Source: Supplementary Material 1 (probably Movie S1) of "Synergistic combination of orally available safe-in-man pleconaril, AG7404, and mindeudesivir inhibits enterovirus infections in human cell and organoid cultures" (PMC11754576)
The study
The authors test pleconaril (binds viral protein VP1), AG7404 (3C protease inhibitor) and mindeudesivir (viral RNA synthesis inhibitor) against enteroviruses in human cell lines and organoids.

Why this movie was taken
Human heart organoids were made from iPSCs reprogrammed from dermal fibroblasts and differentiated for 53 days. They were left untreated or given the drugs (0.1 µM pleconaril, 1 µM AG7404, 10 µM mindeudesivir, or combinations), then infected with coxsackievirus B5 or mock-infected, and filmed after 72 h. The file has no informative caption or label, so which infection and drug condition it shows is unknown. One organoid, single panel, colour brightfield, 10x objective; no fluorescent marker. Movies were analysed with CONTRACTIONWAVE software to quantify contraction. Frame interval and scale are not given.

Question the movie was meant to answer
Does this organoid contract during the recording, and if so, where, how strongly and with what rhythm?

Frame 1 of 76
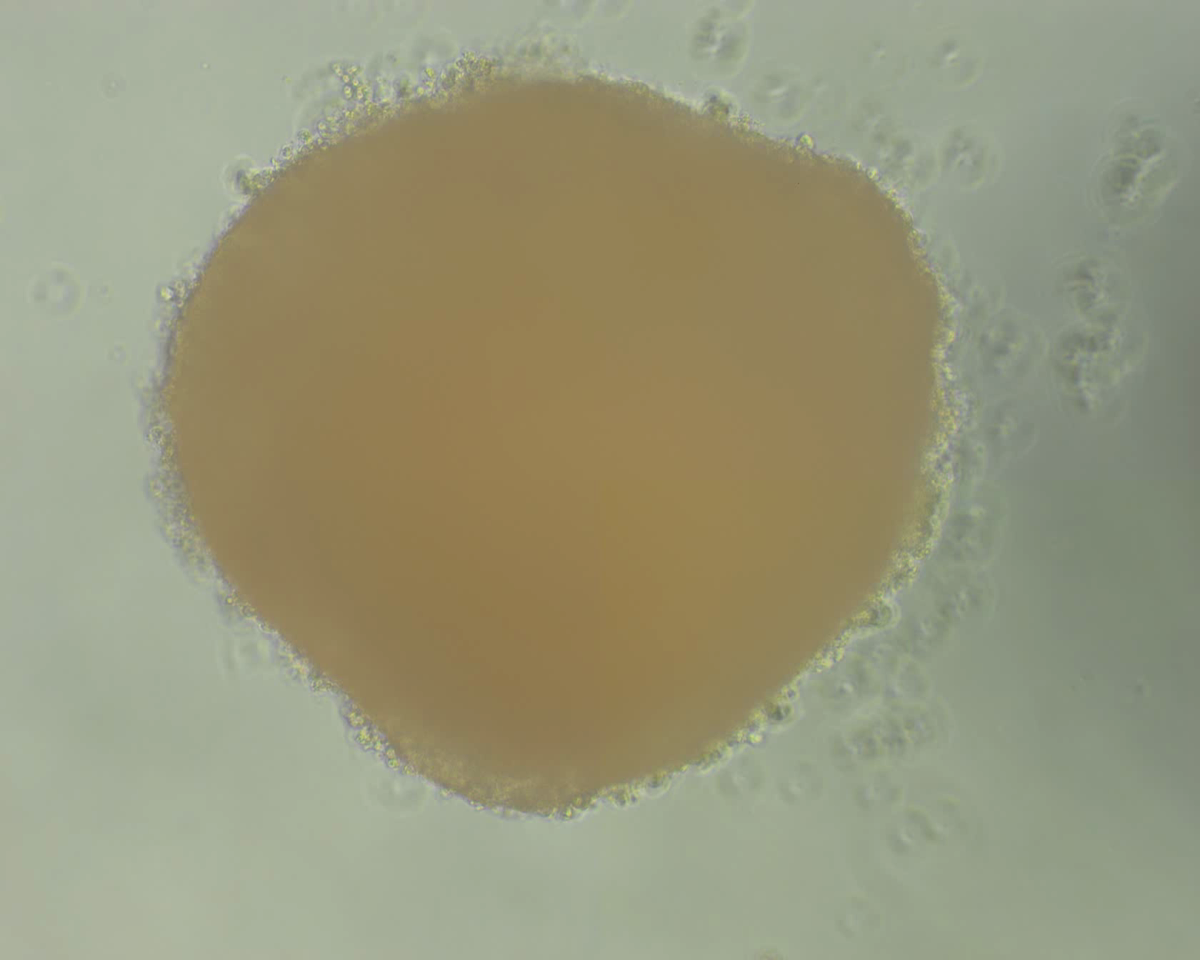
This heart organoid is a compact ball of iPSC-derived cardiac tissue, which at day 53 should consist mainly of cardiomyocytes, probably with fibroblast-like, endothelial or epicardial-like support cells. In such tissue, spontaneously depolarising cells fire action potentials that spread through gap junctions. Calcium entering through L-type channels triggers further release from the sarcoplasmic reticulum, myosin pulls on actin in the sarcomeres, and the tissue shortens until calcium is pumped away. Coxsackievirus B5 could stop this beat: coxsackie B viruses enter cells through the receptor CAR [PMC13712935], enterovirus proteases can cleave dystrophin [PMC6667557], and iPSC-derived cardiomyocytes infected with the related coxsackievirus B3 lose membrane integrity [PMC8472939]. The drugs would block capsid function, polyprotein processing or RNA synthesis, so contraction reports whether the muscle still works.

At this moment the tissue holds together as one dense, rounded mass, so thick that it blocks most light and hides its interior; any beat will have to be read mainly from its edge. Rounded, refractile cells or fragments coat nearly the whole margin, and clumps lie in the surrounding medium. This shedding could reflect viral killing, but long-cultured organoids also lose surface cells, so it does not reveal the condition. One frame cannot show whether the muscle is beating, resting or silent.

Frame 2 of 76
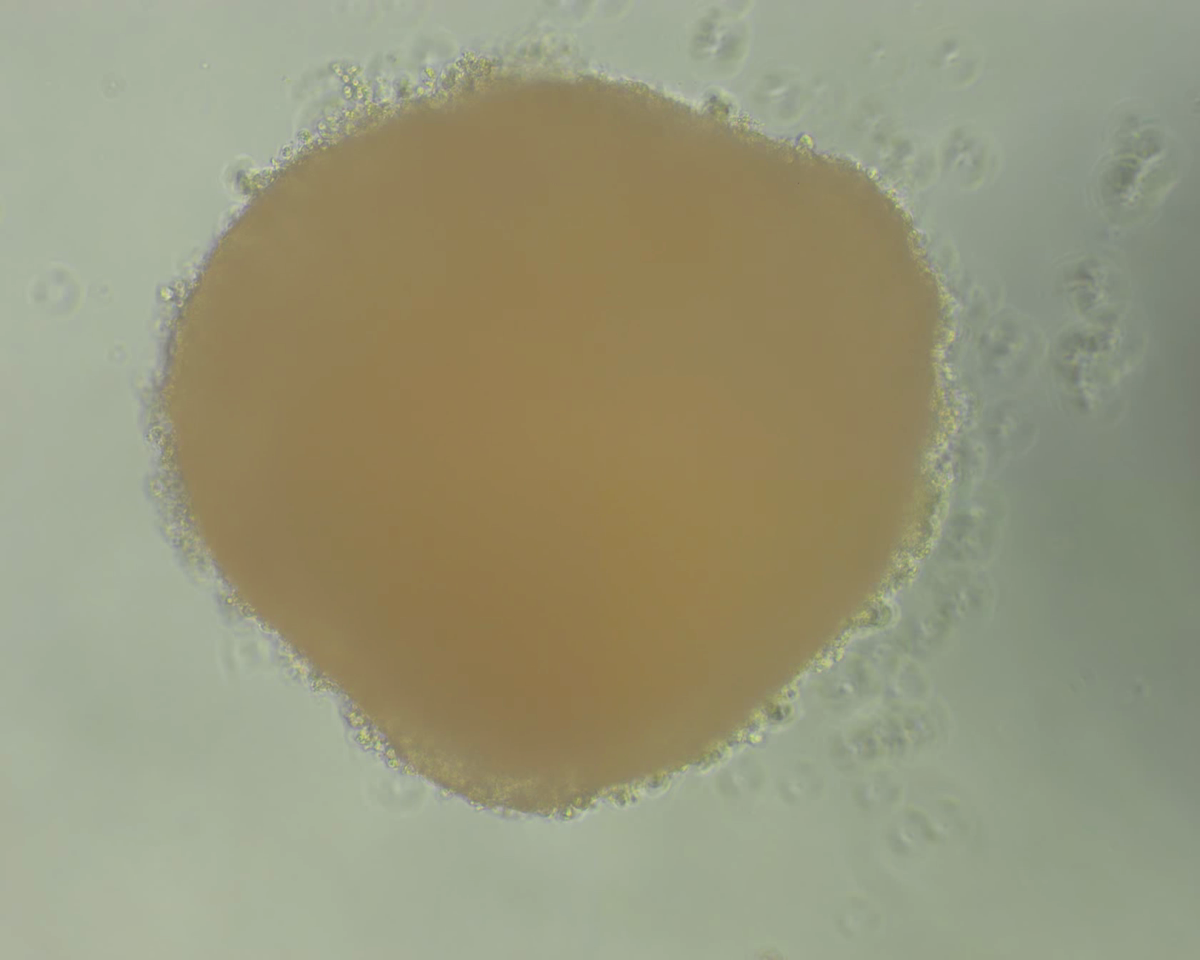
The heart muscle generates no detectable shortening over this interval: the organoid's outline, the rounded cells attached to it and the loose clumps beside it all keep their positions. A contraction strong enough to deform the whole tissue should pull the margin inward or shift its attached cells, and neither happens. The faint change in shading over the opaque core has no matching movement at the edge, so it is better read as video noise than as deforming muscle.

This stillness fits relaxed cardiomyocytes between beats, with cytosolic calcium low and few myosin heads bound to actin, but it fits equally well muscle that no longer fires or can no longer turn excitation into force. A weak twitch deep in the core could also go unseen. With the frame interval unknown, a single step may cover only a small part of a beat cycle, so it says nothing yet about infection or drug protection.

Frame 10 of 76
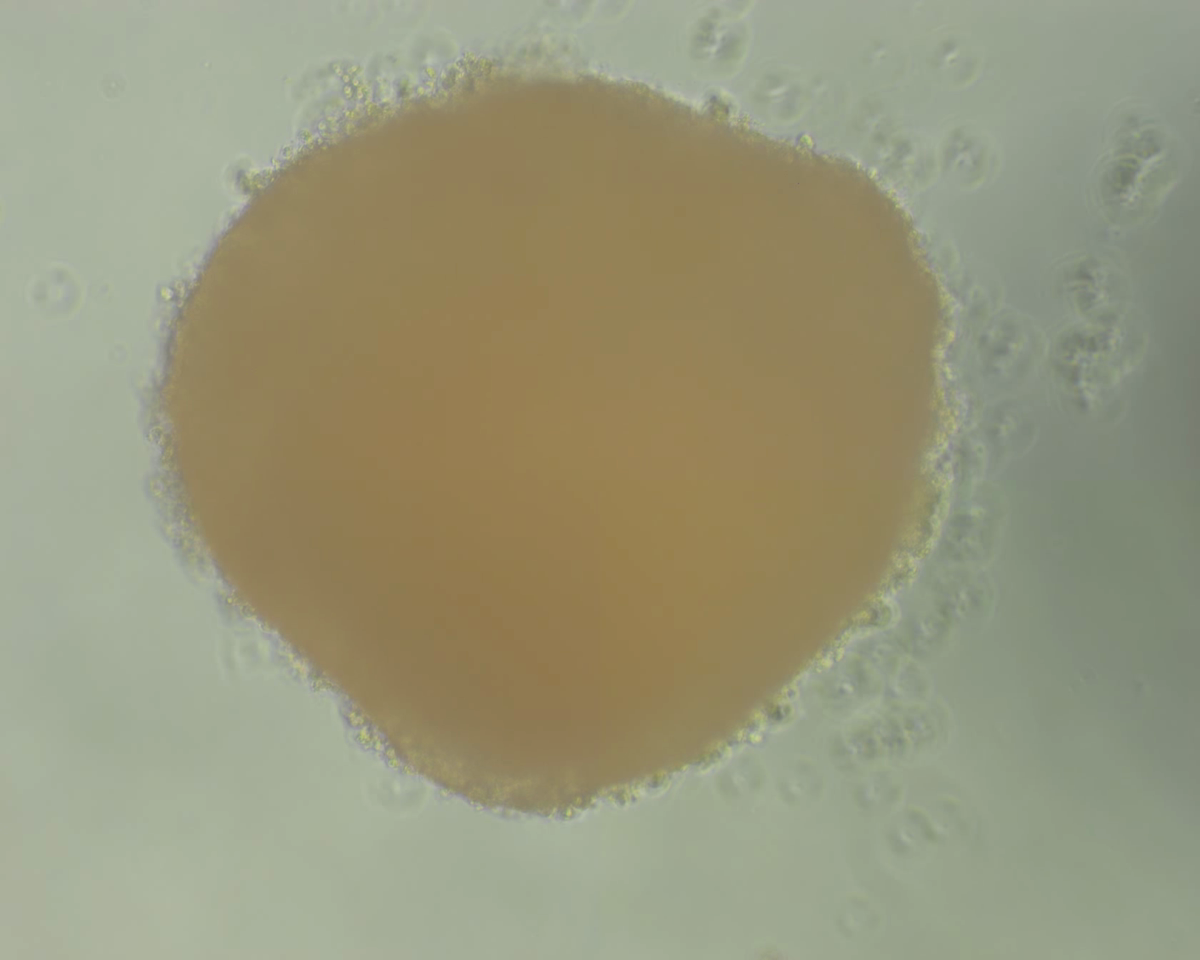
The heart muscle stays mechanically quiet through almost all of these frames: up to frame 9 the organoid's margin neither draws in nor rebounds, and its attached cells hold their spacing. At frame 10 the rim cells suddenly lose sharpness all the way round while barely moving. A detached particle beyond the rim blurs to a similar extent, so the change affects the whole view, as a brief focus shift, knock or encoding loss would, and is not evidence of muscle shortening.

Three companion recordings from the same study help to scale the wait. Those organoids beat regularly, once every 6 to 7.5 frames. If the frame interval is the same here, an organoid at their pace should already have beaten once, so fast, continuous, visible beating is unlikely. That interval is probably much longer than at ordinary video rate, since 25-30 frames per second would mean 200 or more beats per minute in the companions, whereas iPSC-derived cardiomyocytes in one study beat at about 0.5 to 1.3 per second between 24 and 36 °C [PMC10098744]. A slower rhythm and arrest remain open, and the margin shows no cell loss.

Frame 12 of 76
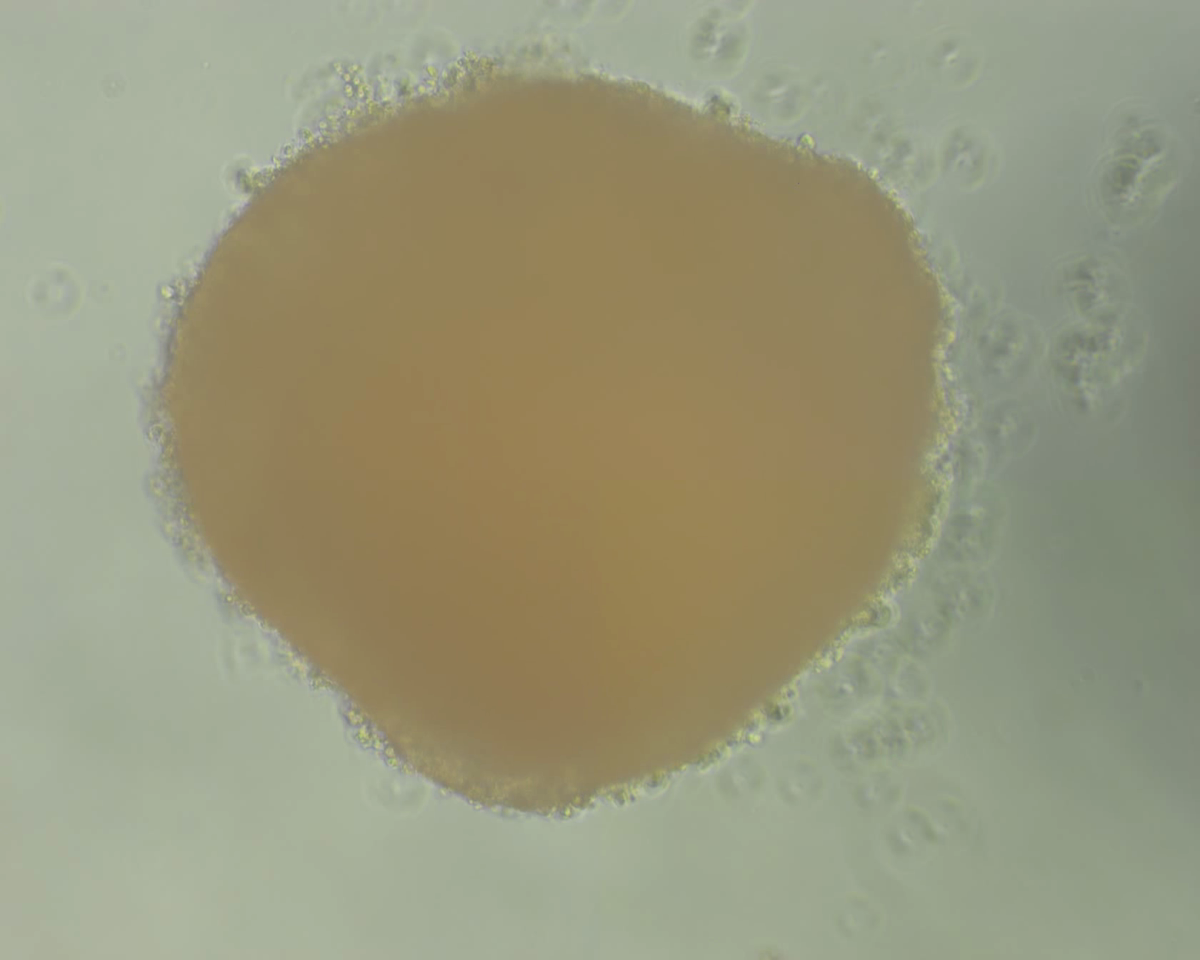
The organoid turns as one piece, by a little under 0.2 degrees clockwise, as it passes through frame 11 into frame 12. The rim on the side away from the loose clumps slides along its own outline by roughly 0.3% of the organoid's width, the opposite flank moves less, and the clumps in the medium stay nearly in place. The margin does not draw inward: the fitted size stays constant to about 0.01%, and the cells keep their spacing. This is a passive-looking roll of the mass rather than a visible shortening of its muscle.

In-focus structures, including the detached particle, are at their blurriest in frame 11 and sharpen again in frame 12, so the likeliest cause is a small knock or focus change that nudged a loosely resting organoid. A single weak twitch that kicked it round cannot be fully excluded, but a beat should pull the rim inward and then release it, and the turned position shows no sign of recoil yet. The patchy shading in the core is compression. The cardiomyocytes could therefore still be resting or arrested, and the infection and drug condition stays open.

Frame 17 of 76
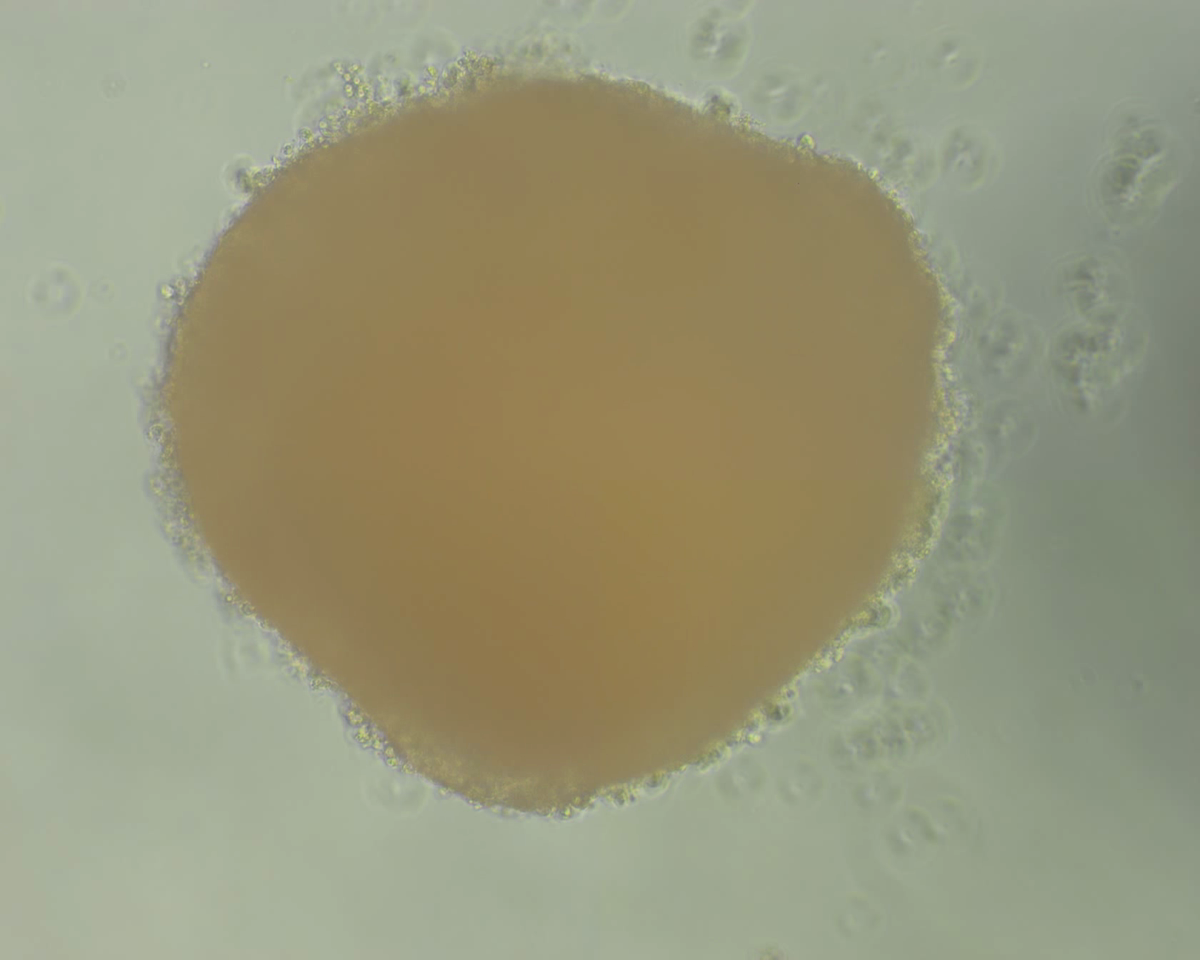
The organoid settles in its new orientation: through these five frames the turn creeps on by only a few hundredths of a degree and does not reverse, while the margin neither shortens nor recoils. The rim cells sharpen stepwise, so frame 17 looks crisper, but this is the image recovering and no tissue thickens. A muscle twitch would normally be followed by relaxation back toward the starting shape, so the missing return supports a passive shift of the whole mass over a beat.

The quiet rim may be more telling than the hidden core. Without blood vessels carrying flow, large organoids are fed by diffusion, and in other organoids the best-supplied living cells lie near the surface while the centre can become starved of oxygen. If that holds here, working cardiomyocytes would probably sit close to the margin, where their pull should be easiest to see. The stillness therefore fits outer muscle that is resting or not contracting, though about a fifth of the recording cannot yet tell a long pause from arrest.

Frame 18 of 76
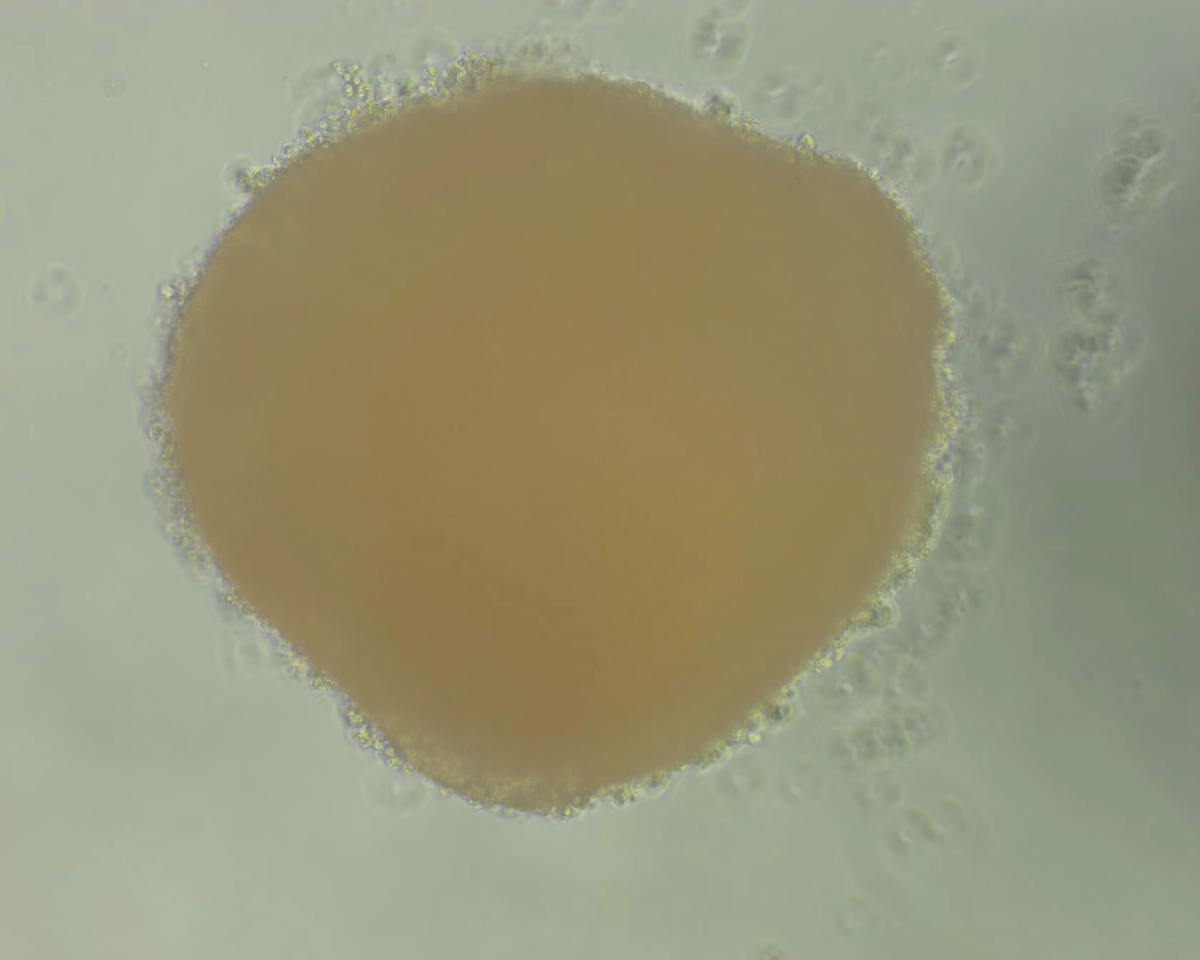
The heart muscle does not visibly contract over this single step: the margin, its coat of rounded cells and the loose clumps in the medium all hold their positions, and the only difference is blocky shading in the featureless core, which is compression and not tissue movement.

The still clumps are a weak clue. In other cardiac organoids a beating mass may tug on attached debris or stir the fluid beside it, but these clumps are out of focus and may be resting on the dish, so a beat need not move them. The rim cells, attached to the tissue itself, are the better gauge, and they show no force change large enough to reach the surface. Cardiomyocytes resting between beats and cardiomyocytes that have stopped beating would both look like this, and the infection and drug condition stays open.

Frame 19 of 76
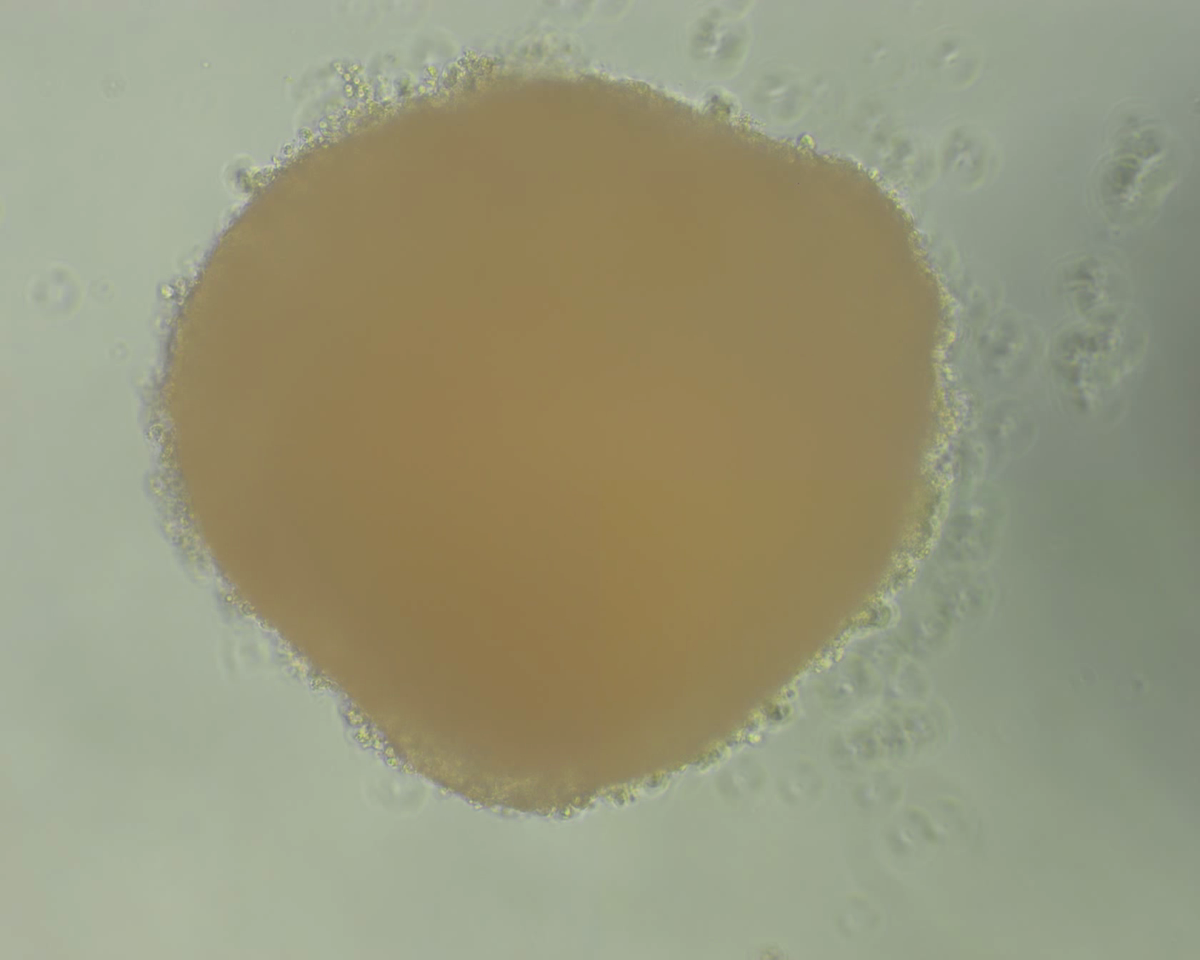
The heart muscle again produces no visible shortening: the margin and its attached cells sit where they did one frame earlier, including the stretch of rim beside the core where the shading changed most. Because that shading shifts without carrying any tissue edge with it, it is compression rather than a contraction wave passing through the muscle.

The force made by myosin in the outer cardiomyocytes is therefore not changing enough to deform the mass, as would happen in diastole, in muscle that has lost its beat, or in muscle held at a fixed tension. One more quiet frame does not separate pause from arrest.

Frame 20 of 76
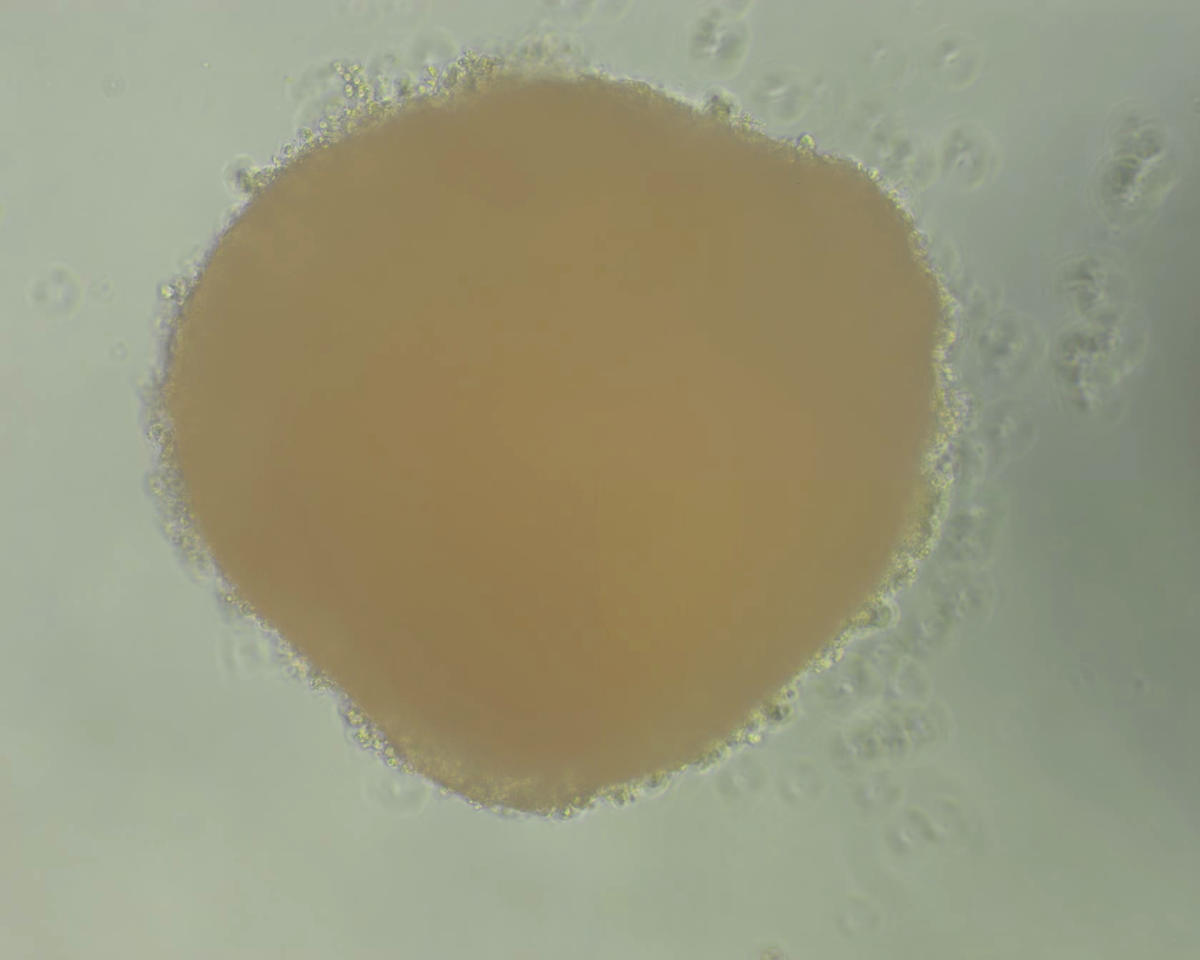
The heart muscle makes no visible contraction over this step: the margin and the rounded cells attached to it keep their positions all the way around, and the patchy shading in the core is again compression, with no tissue edge moving with it.

Cardiomyocytes in a ball like this have no visible outside anchor to pull against, so the main load on them is probably the stiffness of the tissue itself. Coordinated firing should therefore show up as shortening at the rim, unless a stiff matrix or a large non-muscle core resists it. The quiet rim fits relaxed muscle between beats, muscle that is no longer excited, or scattered cells pulling too weakly or out of step to deform the mass. One more still frame does not choose among these, or between infection and drug conditions.

